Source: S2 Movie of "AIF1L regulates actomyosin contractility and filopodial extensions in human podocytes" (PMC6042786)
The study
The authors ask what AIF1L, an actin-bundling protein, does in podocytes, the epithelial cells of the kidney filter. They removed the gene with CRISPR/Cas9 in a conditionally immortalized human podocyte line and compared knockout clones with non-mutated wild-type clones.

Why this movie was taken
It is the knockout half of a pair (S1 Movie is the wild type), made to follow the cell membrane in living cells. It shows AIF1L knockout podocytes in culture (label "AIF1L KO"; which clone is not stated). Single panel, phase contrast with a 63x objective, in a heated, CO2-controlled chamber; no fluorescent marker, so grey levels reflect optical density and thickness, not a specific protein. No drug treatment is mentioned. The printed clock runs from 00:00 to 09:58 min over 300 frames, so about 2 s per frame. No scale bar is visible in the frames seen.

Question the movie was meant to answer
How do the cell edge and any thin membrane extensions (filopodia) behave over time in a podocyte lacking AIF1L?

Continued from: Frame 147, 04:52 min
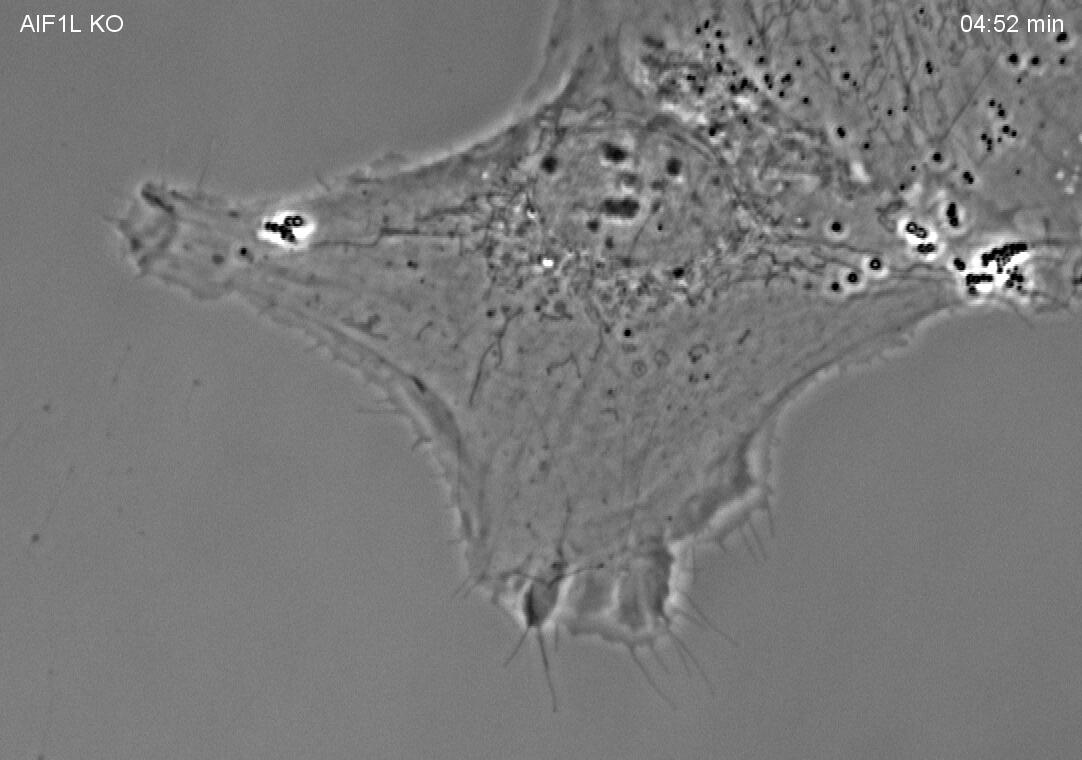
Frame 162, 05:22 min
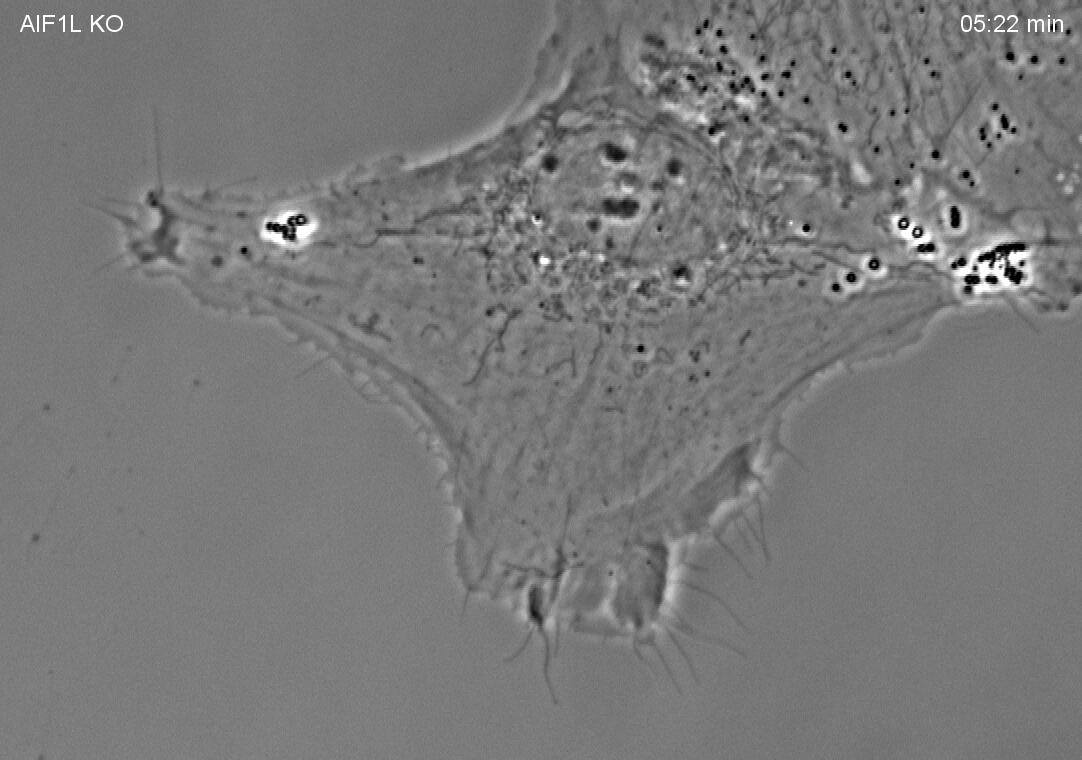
The podocyte is now gathering up the thin sheet at its arm tip as well, while spikes there remain. The rod at the tip's upper corner curls into a hook within about 10 s. By the end the sheet behind it has condensed into a dense, star-shaped knot, with a long spike pointing up and others outward. Probably actin flow pulls the sheet in around stiffer bundles; whether those spikes grew or swung into focus is unclear.

On the lobe's neighbour-facing flank, the parallel spikes stand out farther as the fold behind them broadens. Above them a new spike, a mere stub at 04:58, lengthens steadily to more than twice that length by the end, as expected of assembly at its tip. At the lobe's neighbour-facing corner, the upright folds consolidate into a denser patch, with several filopodia still fanning outward, but from about 05:10 the far corner starts to push out a smooth rim, so the two corners act independently.

Beside the nucleus, one dense body stays still until about 05:10, then runs toward the nucleus over roughly 8 s and stops. That stop-and-go suggests dynein-driven transport along microtubules. Without AIF1L, sheet loss here still does not remove filopodia.

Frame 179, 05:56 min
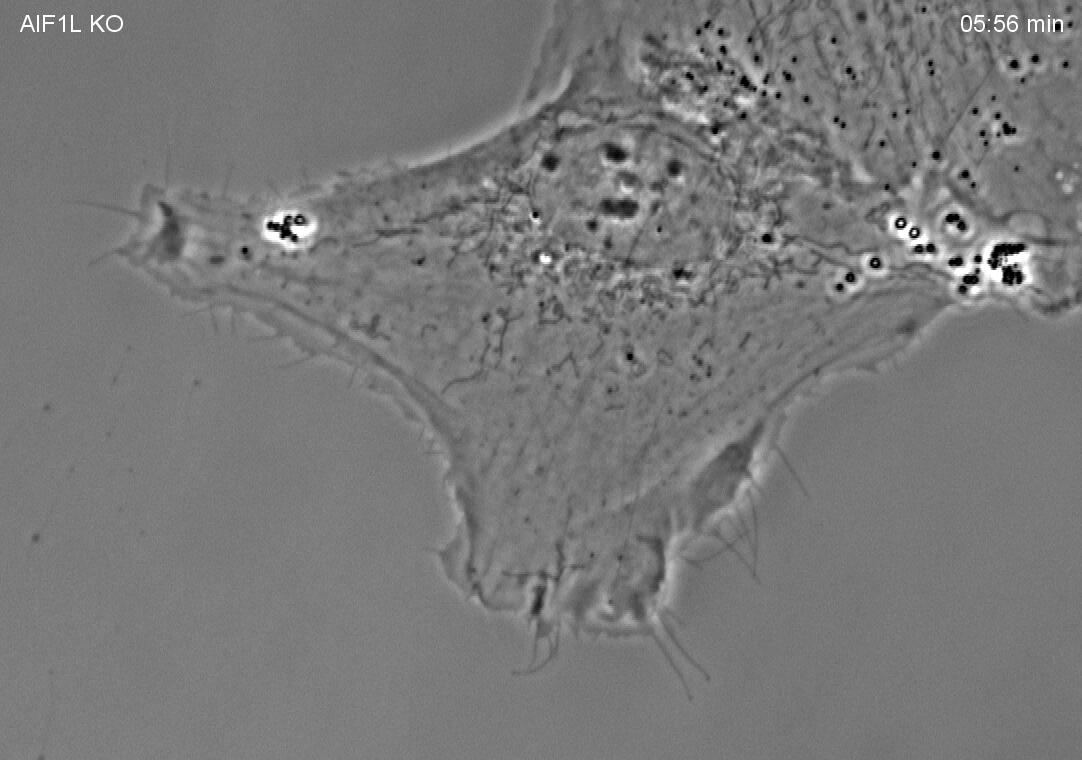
The podocyte is spreading thin sheet again at two places while its filopodia swing and one lengthens, so the withdrawal at its free ends was temporary. At the arm tip, the star-shaped knot opens into a dense ridge set farther back, with flat membrane ahead of it. Probably branched actin is refilling the edge while actin flow carries the ruffle inward. The lobe's far corner pushes its smooth flap out until about 05:38; then a fold darkens behind its rim and the advance stops. The dense folds at the neighbour-facing corner thin to a narrow band.

On that flank, the recently appeared spike lengthens gradually throughout, by roughly half again, which fits tip assembly better than a focus jump. The lower spikes swing until some cross, supporting free ends, and the corner's fan reduces to two long shafts.

At the lobe tip, the longest filopodium bends until its outer half points sideways, its base staying put. In other cells, twist built up in the actin shaft buckles and swings filopodia (PMC8960877); fluid motion or contact with the shaft beside it could also do this.

Beside the nucleus, a dense body runs inward again between 05:34 and 05:40, then nearly stops, consistent with intermittent dynein-driven transport.

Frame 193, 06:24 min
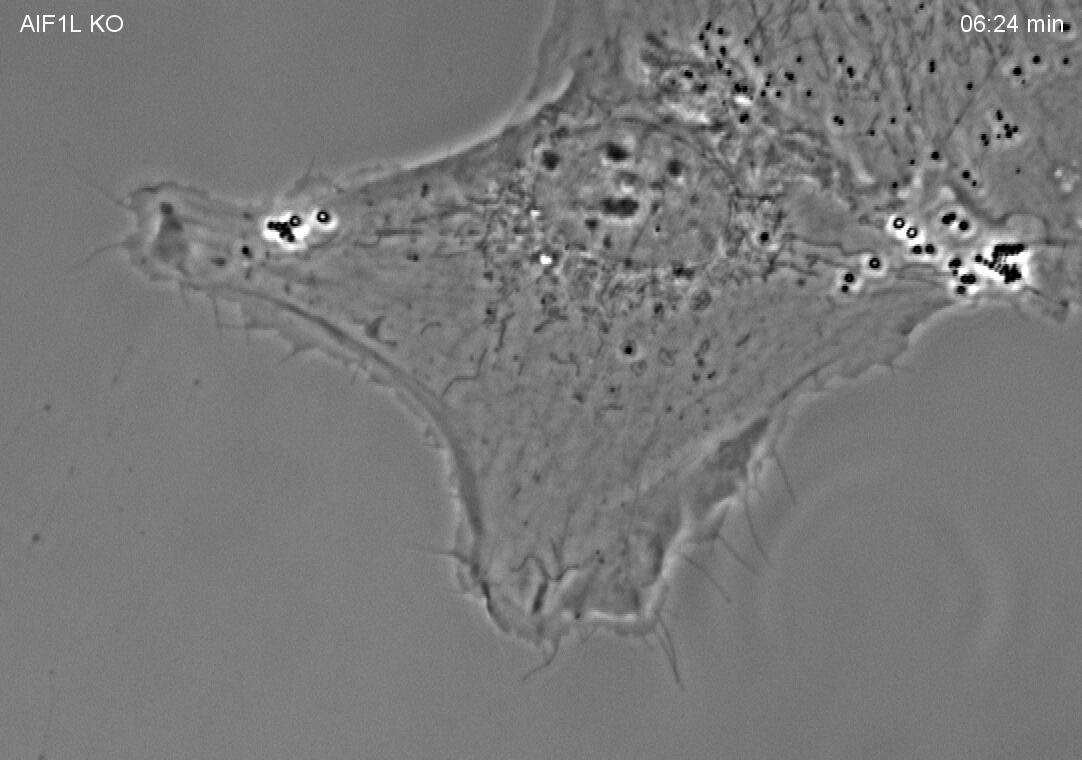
The podocyte is pulling back the small flap it had just pushed from the lobe's far corner, leaving a thin sideways spike. The spike shows by about 06:06 and stands out farther as the flap narrows around it, so it is probably a filopodial bundle exposed by the withdrawing sheet, or a retraction fibre if its far end is stuck. Without AIF1L, a new extension thus need not mean active outgrowth.

On the neighbour-facing side, the crossed spikes separate into a fan and the corner's two long shafts swing closer together, further evidence for free ends. The corner's dense fold thins behind a smoother rim. At the arm tip, the dense ridge persists until about 06:20, then turns paler and more diffuse, as expected if the ruffle flattens, though a slight focus change could add to this.

From about 06:10, one dense body leaves the arm's cluster and moves toward the nucleus, probably carried by dynein along microtubules.

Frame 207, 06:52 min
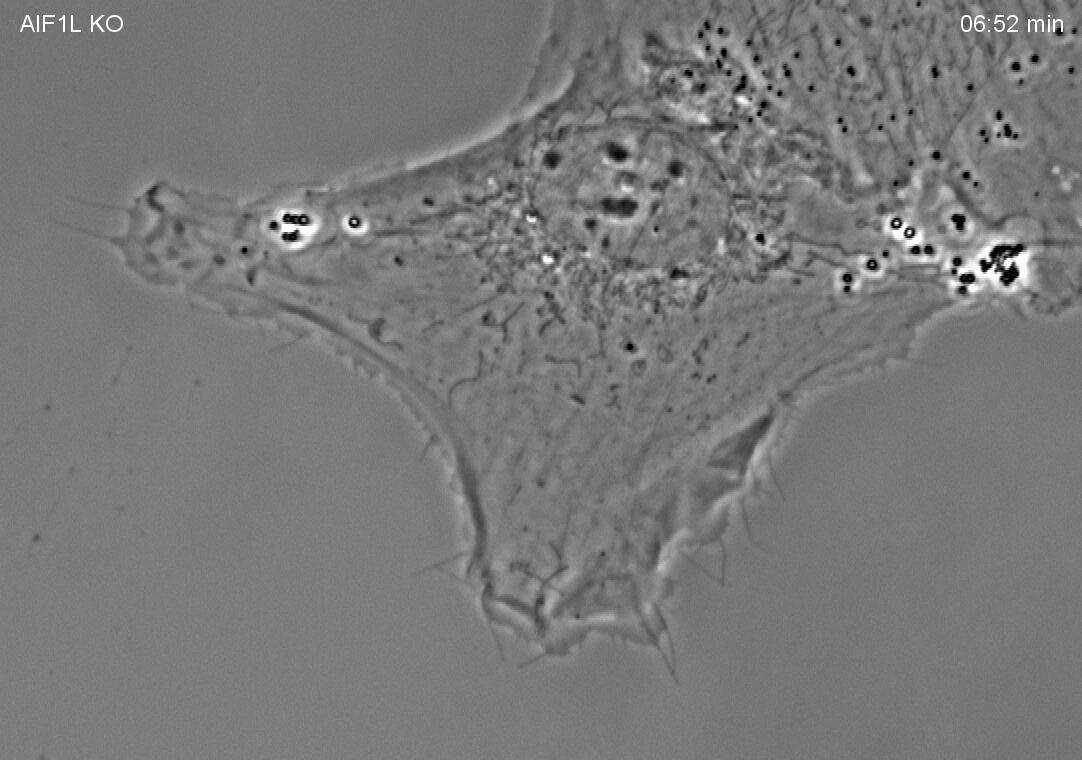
The podocyte is moving its folding to new places along the edge, so without AIF1L its ruffles remain short-lived. At the arm tip, the dense patch breaks into small, pale remnants by about 06:38 and a dense hook gathers at the upper corner by about 06:48; probably one ruffle flattens as the sheet folds elsewhere. At the lobe's far corner a new dense fold builds behind the rim late in the interval, while the neighbour-facing fold divides into separate patches.

The sideways spike at that far corner stays nearly level until about 06:48, then tilts outward, so a free-ended filopodium now fits better than the retraction fibre I allowed for. The arm's spikes swing until two lie nearly parallel, and those on the neighbour-facing flank look shorter, through retraction or tilting out of focus.

In the arm, the departing dense body jumps toward the nucleus within about 4 s and then stalls, again consistent with intermittent, probably dynein-driven transport.

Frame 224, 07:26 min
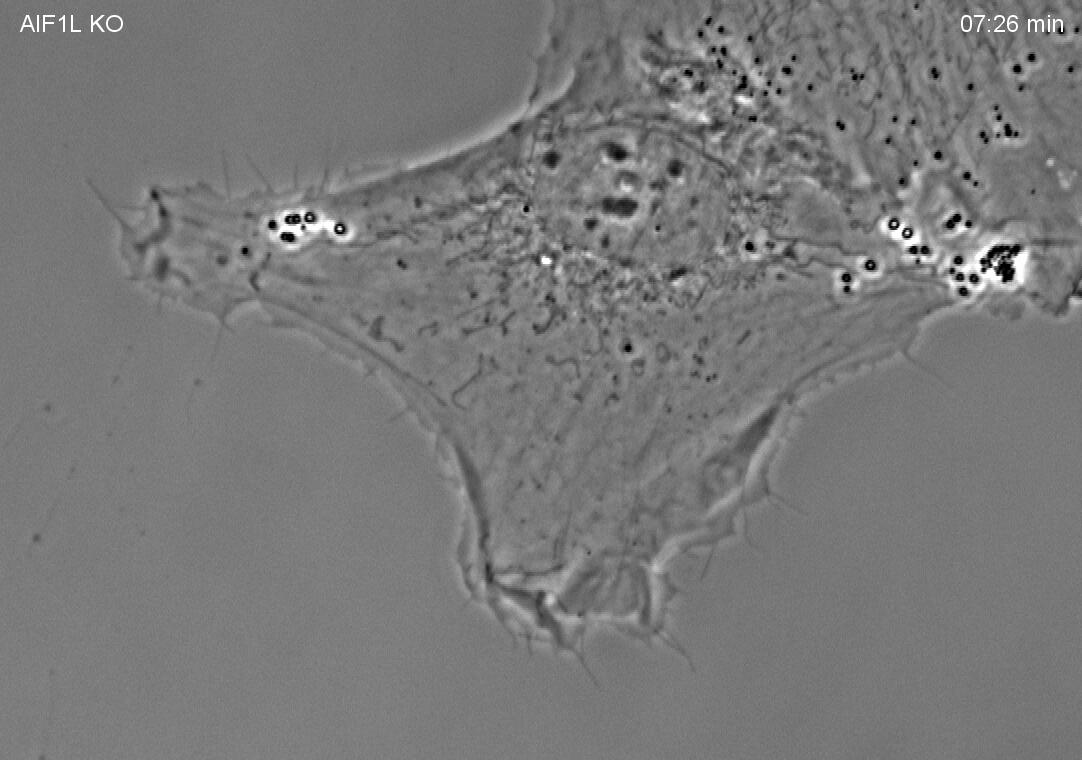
The podocyte is spreading sheet at the lobe's far corner where it had folded and withdrawn, so without AIF1L retreat and refilling still alternate at one site. The corner's sideways spike swings toward the arm until about 07:08 and is no longer visible from about 07:14; by 07:20 a thin, smooth rim bulges from the flank there. Branched actin probably pushed it out, and the spike may have been absorbed, retracted or left focus. Just behind the lobe tip, the fold thickens into a slanting band, while the neighbour-facing fold pales and narrows as its rim smooths.

At the arm tip, the hook extends into a ridge across the end by about 07:08. Along the arm's upper border, several filopodia show as stubs from about 07:00 and lengthen together over the next 20 s or so. Their gradual rise fits actin assembly at their tips, although some swing as they lengthen. A spike on the neighbour-facing border lengthens too, so this cell without AIF1L is extending filopodia at separate sites at once.

The dense body that left the arm's cluster wavers, then moves back toward it after about 07:14. Dynein alone would not do that; kinesin probably pulls outward too, and vesicles carrying both motors pause and reverse in this way (PMC10662051).

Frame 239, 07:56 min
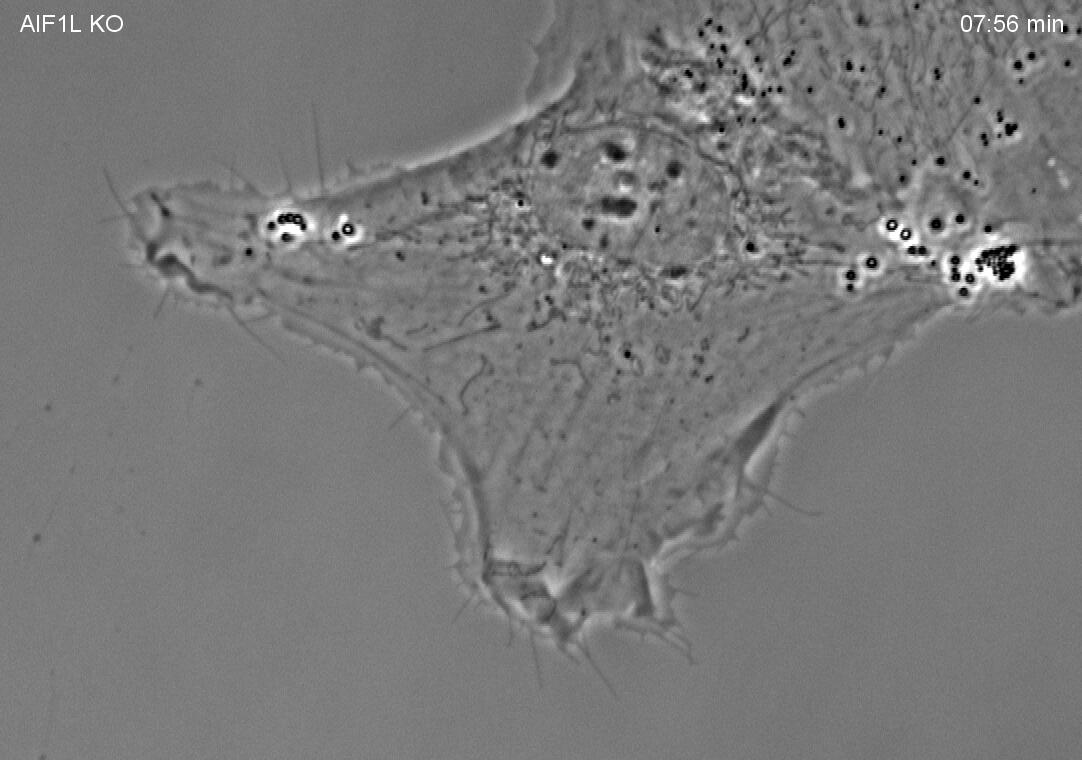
The podocyte is folding sheet along the underside of its arm while thin membrane spreads on the neighbouring concave border, so without AIF1L these edge activities still vary from site to site. From about 07:36 a dense patch below the arm tip lengthens into a sinuous ridge running back along the margin, probably a ruffle as the edge lifts. On the concave border, small scallops advance outside the thickened band, consistent with branched actin adding narrow veils without moving the underlying arc.

The spike beneath the arm swings from straight outward to a long slant beside that border by about 07:40, evidence for a free-ended filopodium. On the upper border, an upright filopodium already visible by 07:38 stands out farther and sharper by the end, probably lengthening as it comes into better focus. At the lobe's far corner, the smooth rim becomes short-spiked, and the slanting fold breaks into a compact knot.

A small dense body leaves the arm's cluster between about 07:46 and 07:52, stopping beside its outlying companion, again consistent with short motor-driven runs.

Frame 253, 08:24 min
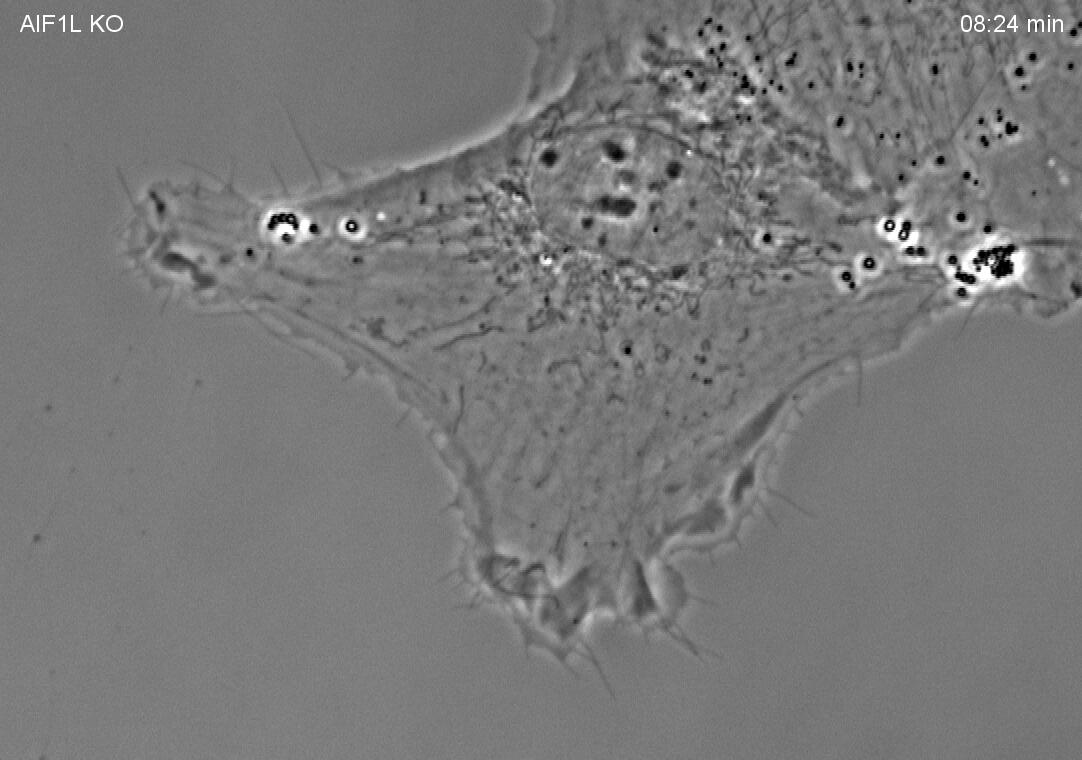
The podocyte is widening the thin veil along the concave border between arm and lobe, so without AIF1L membrane still advances over an edge that has stayed inwardly curved. Near the arm, separate scallops join into a broader strip, while a thin fibre inside it becomes more distinct. Probably branched actin extends membrane beyond a contractile bundle that still bears load. The slanted spike there stays clear of the border until about 08:20, then swings down and by 08:24 lies along the veil's edge, still traceable; a shorter shaft that crosses its base pivots the other way.

The ridge beneath the arm tip shortens into a compact knot, as if the ruffle were folding back. At the lobe's neighbour-facing corner, a smooth bulge refills from about 08:06. The upright filopodium on the arm tilts but persists, supporting a free end.

The small dense body runs back between about 08:06 and 08:14 and stops at the edge of the arm's cluster, while a tiny bright body beside the same companion moves toward the nucleus, consistent with organelles being transported in opposite directions.

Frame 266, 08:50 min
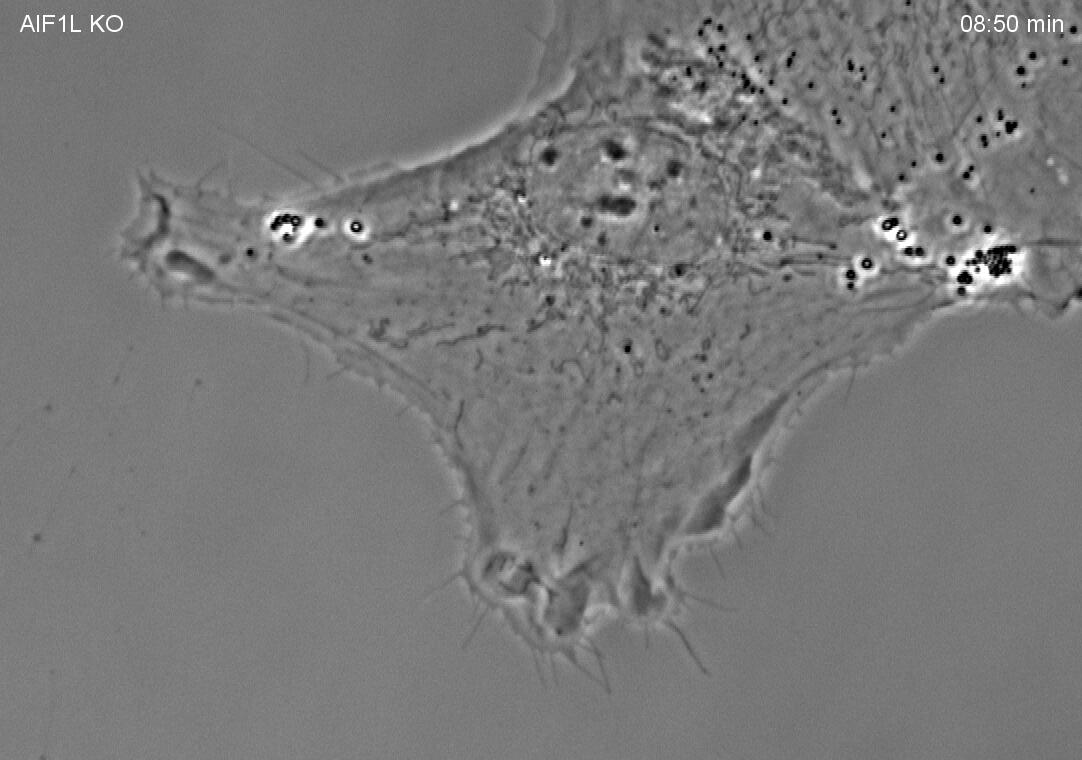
The podocyte is withdrawing the smooth bulge it had just refilled at the lobe's neighbour-facing corner, so without AIF1L this corner's sheet still lasts well under a minute. The bulge narrows stepwise and is nearly gone by 08:50, leaving a long shaft from the corner that stands out farther and points more steeply outward. Along the adjoining flank, separate dense patches join into one continuous band by about 08:42; probably the folded sheet is being gathered inward by actin flow.

At the arm tip, the upper knot lengthens into a curved ridge as flat membrane extends a little ahead of it, consistent with renewed branched assembly in front of a ruffle. The upright filopodium on the arm's upper border leans down to a low slant without obvious shortening, again a free end. Beneath the arm, the slanted shaft merges with the veil's edge by about 08:32; from 08:44 a curved spike hangs free farther along that border, perhaps its outer end peeling away or a separate filopodium.

The tiny bright body pauses for about 10 s, runs toward the nucleus between 08:40 and 08:46 and pauses again, so it shows the same stop-and-go transport as the dense bodies.

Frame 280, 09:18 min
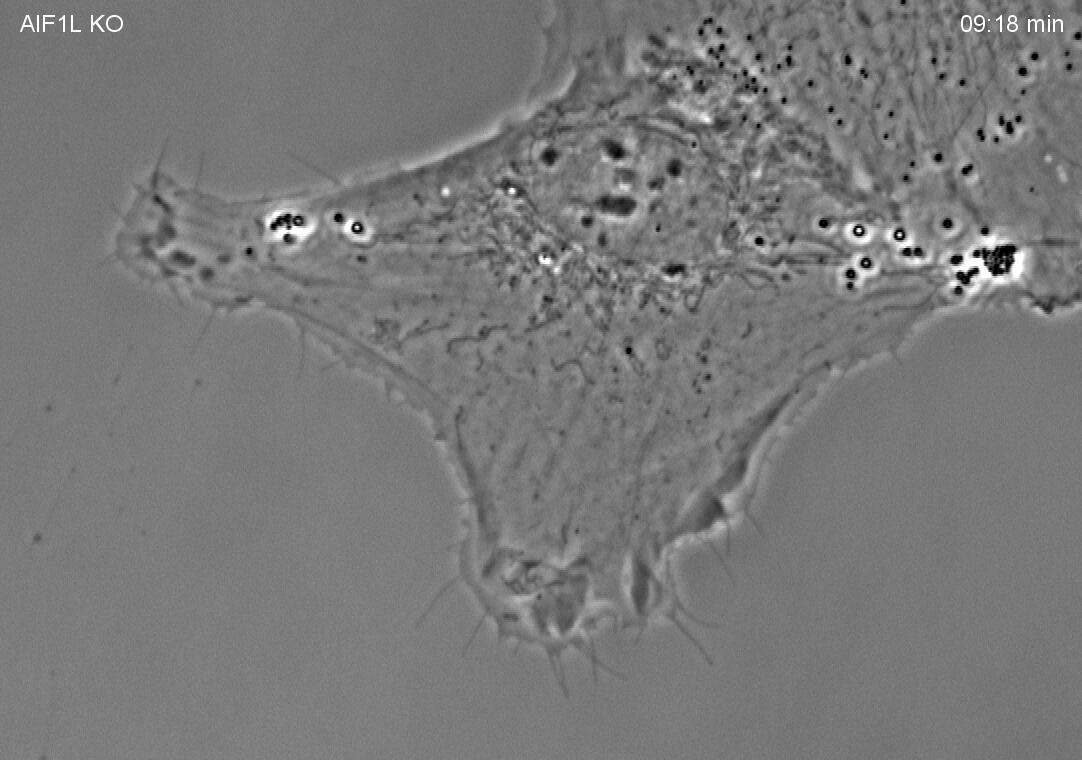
The podocyte is spreading flat sheet outside its folds on the lobe's neighbour-facing flank, so the inward gathering I described there is now joined by renewed outgrowth. A smooth pale rim widens ahead of the dense band, most clearly from about 09:04, while the band narrows and its lower end condenses into a wedge. Probably branched actin extends the edge while older sheet stays folded behind.

At the arm tip, the curved ridge and lower knot break into smaller patches late, by about 09:14, as the end becomes rounder, fitting ruffles that flatten. The lobe's corner fold narrows to an upright blade, yet the long shafts beside it persist. On the arm's upper border, the long low filopodium swings down to the edge and cannot be followed after about 09:00; a shorter one rooted beside it remains.

Toward the neighbour, paired dense bodies separate between about 09:08 and 09:14 as one runs toward the nucleus. In the arm, the small dense body beside the cluster moves out toward its companion in the same seconds. The tiny bright body slips slightly back from the nucleus, so it too can reverse.

